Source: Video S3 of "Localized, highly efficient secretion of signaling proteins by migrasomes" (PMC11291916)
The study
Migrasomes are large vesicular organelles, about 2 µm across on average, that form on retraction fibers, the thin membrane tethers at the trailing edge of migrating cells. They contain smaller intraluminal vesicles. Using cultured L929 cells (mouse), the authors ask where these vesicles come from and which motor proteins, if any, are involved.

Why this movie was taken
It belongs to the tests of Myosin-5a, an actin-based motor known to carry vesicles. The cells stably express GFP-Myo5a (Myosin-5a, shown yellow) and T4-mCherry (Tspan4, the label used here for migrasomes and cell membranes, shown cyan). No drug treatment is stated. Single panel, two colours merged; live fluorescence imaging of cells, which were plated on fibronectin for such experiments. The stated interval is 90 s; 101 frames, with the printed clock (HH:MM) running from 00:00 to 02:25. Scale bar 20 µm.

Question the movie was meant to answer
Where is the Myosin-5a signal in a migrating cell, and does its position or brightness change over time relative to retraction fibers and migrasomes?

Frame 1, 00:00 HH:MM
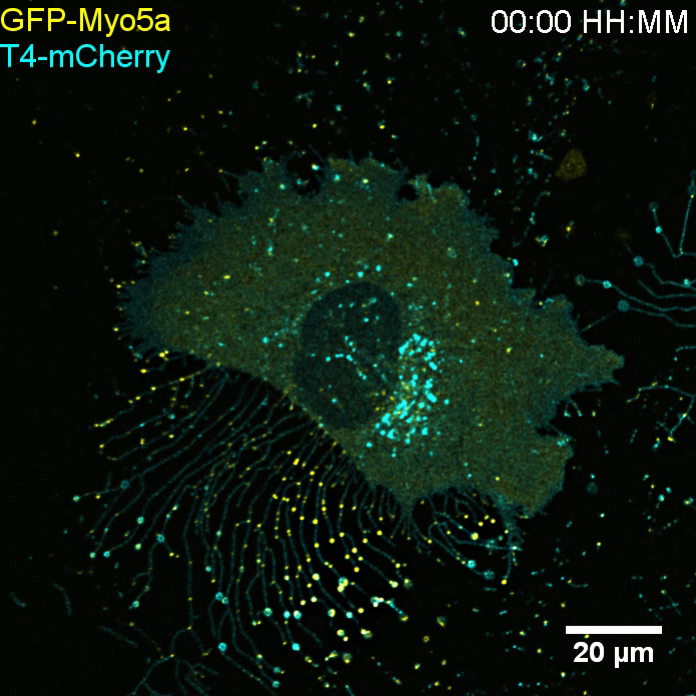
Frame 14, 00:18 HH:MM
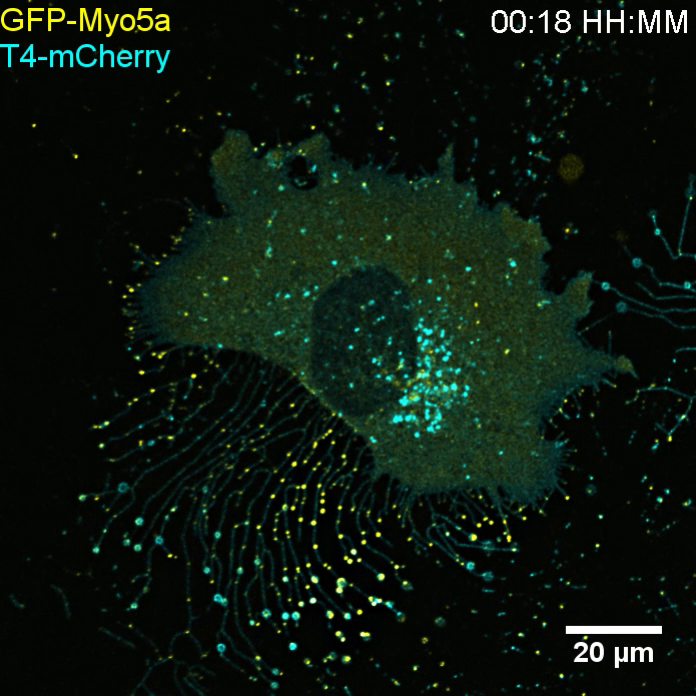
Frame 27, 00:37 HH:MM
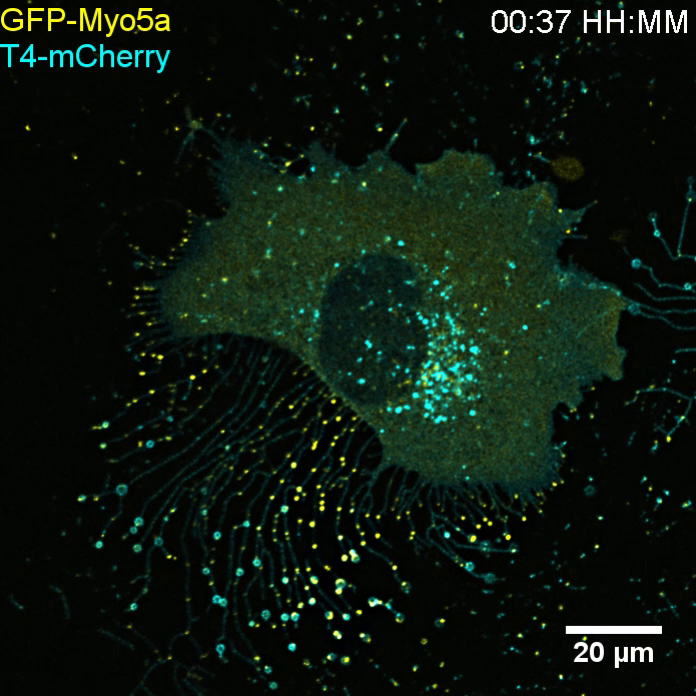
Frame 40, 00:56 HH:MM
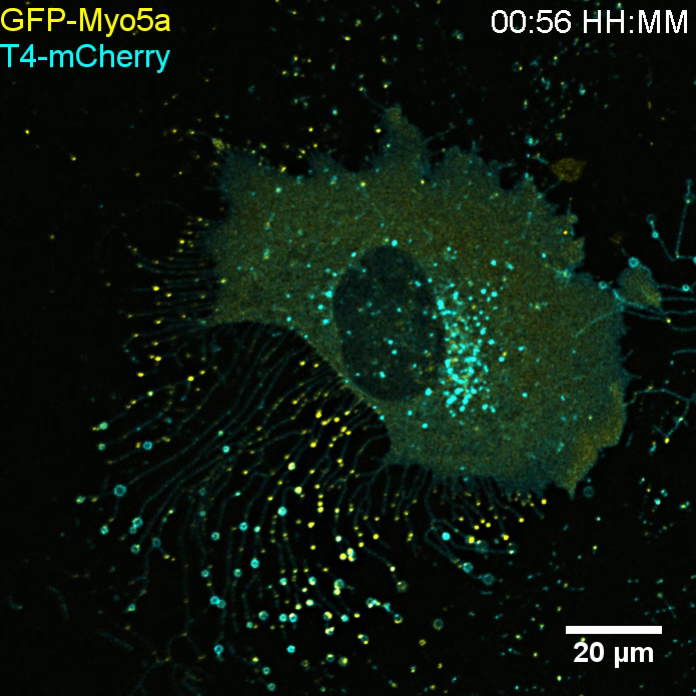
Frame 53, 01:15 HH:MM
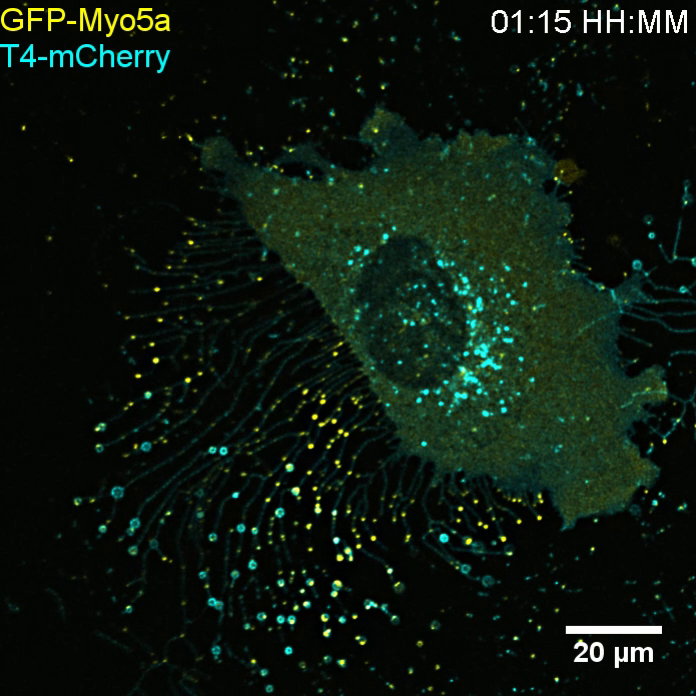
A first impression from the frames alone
Many Myosin-5a puncta stay small and Tspan4-poor while others of similar or younger age convert. Frames: puncta in the central band and near the lower end of the rear remain mostly Myosin-5a-dominant to 02:25, whereas the upper column fills with Tspan4. A lower-flank group is present in the first and last frames, though the identity of individual dots was not tracked. Inference: Myosin-5a presence is not sufficient for growth. A second condition, such as fiber tension, adhesion, time since separation from the body or vesicle load, may set competence. The non-converting group is a natural internal control for the order described above.

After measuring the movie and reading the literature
Myosin-5a dots often fail to become migrasomes
In one crawling cell, 24 of 56 Myosin-5a dots followed for at least an hour and a half gained a Tspan4-rich migrasome membrane and 32 did not, and the dots that started brighter were the ones more likely to grow.

When this cell crawls away it leaves Myosin-5a dots on its retraction fibres. The first reader suspected that some become migrasomes and others, just as old, do not. Following dots singly supports that in this one cell, and changes the map.

After drift correction I linked dots through the movie. Of 56 Myosin-5a-dominant dots starting near the margin and followed for at least 90 minutes, 24 gained a Tspan4 body and 32 did not (after removing one dot already in a ring). Montages show yellow dots acquiring cyan rings while others sit unchanged. Among 23 dots whose appearance was seen, 10 grew and 13 did not. Growth began 15 to 111 minutes after tracking began, and about half the non-growers outlasted the slowest converter beyond 12 µm. Neither 'all newcomers' nor 'one common delay' fits, though later conversion cannot be excluded.

The regional contrast is not as described. Central and upper dots grew at similar rates (15/33, 6/13); only the lower flank stayed yellow (1/7), and the margin hardly receded there. Conversion was rare within 12 µm (2 events) and commoner beyond (26). But once the flank and young dots are removed the interval reaches no effect, and total time beyond 12 µm did not differ between fates. The paper already plots diameter against distance. The flank is therefore not a clean internal control.

What best predicts fate is starting Myosin-5a brightness: 3 of 19 grew in the dimmest third, 12 of 19 in the brightest. This holds within the central band, in known-age dots and under region-stratified permutation. Against it, a tighter first scoring found nothing, growers also began with slightly more Tspan4, and 14 of 24 had an equally bright non-grower nearby. The paper's knockout cells still show migrasomes. So brightness is a correlate; cause is untested. Neighbours tend to share fate, only borderline within regions; tension and adhesion are invisible here.

The paper says migrasomes grow around the dots 'in many cases', and Figure 3 shows bare dots; I found no count of either fate. The nearest paper, PMC9950420, describes Tspan4-poor swellings of which some grow and others shrink back. This is the same logic seen with a motor label. 'Presence is not sufficient' within 145 minutes is supported; the proposed second condition is not tested. Video S5 agrees only by eye.

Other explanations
A) Pure ageing with one delay. Against: onset 15 to 111 min; 17 of 33 outlasted the slowest converter beyond 12 µm. For: late conversion is not excluded, and age alone is significant in the hazard model (0.89±0.32). About 15% as the whole story.
b) Local or fibre-level property (tension, adhesion, pre-set sites). For: nearest neighbours share fate, 72% against 54%, p=0.010. Against: within regions only 65% against 50%, p=0.055. Not measured directly. About 45% as an additional variable.
c) Junction or branch position: 2.42 against 2.18, p=0.19, with a crude score; not excluded.
d) Competition on crowded fibres: neighbour number equal, p=0.95, and neighbours agree rather than oppose; about 10%.
e) Brightness only marks an earlier-advanced or larger site, not cargo load. For: higher starting T4 in growers, migrasomes in knockout cells. About 45%.
f) Focus or bleaching: cell-body T4 26.7 to 25.2, but fibre T4 (90th percentile) 24.0 to 15.6, so some dim lower-left non-growers may be out of focus. It cannot explain bright non-growers beside growers. About 10%.
g) Mistracking: montages show stable dots; below 5% for the headline.

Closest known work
Nearest opened: PMC9950420 (passages read). Tspan4-poor swellings form first; some recruit TSPAN4 and grow stably, others form and shrink back; 252 migrasomes classified. Same: two fates separated by TSPAN4 recruitment. Left as new: counted fates of Myosin-5a-labelled sites and the brightness association, in one L929 cell.
PMC11291916 (source, read): mixed fate implied; size against distance plotted.
PMC10397319 (passages read): PIP5K1A, PI(4,5)P2, Rab35 and integrin mark sites before TSPAN4; no Myo5a.
PMC11900186 (passages read): tension-driven bulging, preferentially at junctions and tips; no motor.
PMC12408842 (review, passages read): sphingomyelin synthase 2 foci set sites; only 'some of' the swellings grow.
PMC5674152 (search hit, not opened): integrin-matrix pairing.

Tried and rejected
Region as the determinant (15/33 against 6/13): rejected. Crowding (p=0.95), branch number (p=0.19) and fibre T4 (p=0.21 to 0.56): no difference. Early movement: p=0.13; larger total displacement of growers (0.75 against 0.29 µm, p=0.001) may come from swelling. Time spent beyond 12 µm did not differ (87 against 70.5 min, p=0.57), which also weighs against a simple distance rule. Other starting variables in the first scoring (distance, start time, T4): none significant. Migrasomes born without Myo5a: of 34 new T4 bodies none had GFP <600 units before onset and 4 had <1200, where random fibre-field sites gave 29 median and 450 at the 90th percentile; the search used the summed signal and is one cell, while the paper's knockout shows they can form. Needed but not possible here: direct tension, adhesion or vesicle-load measurement, a second two-colour cell at this resolution, and longer follow-up.

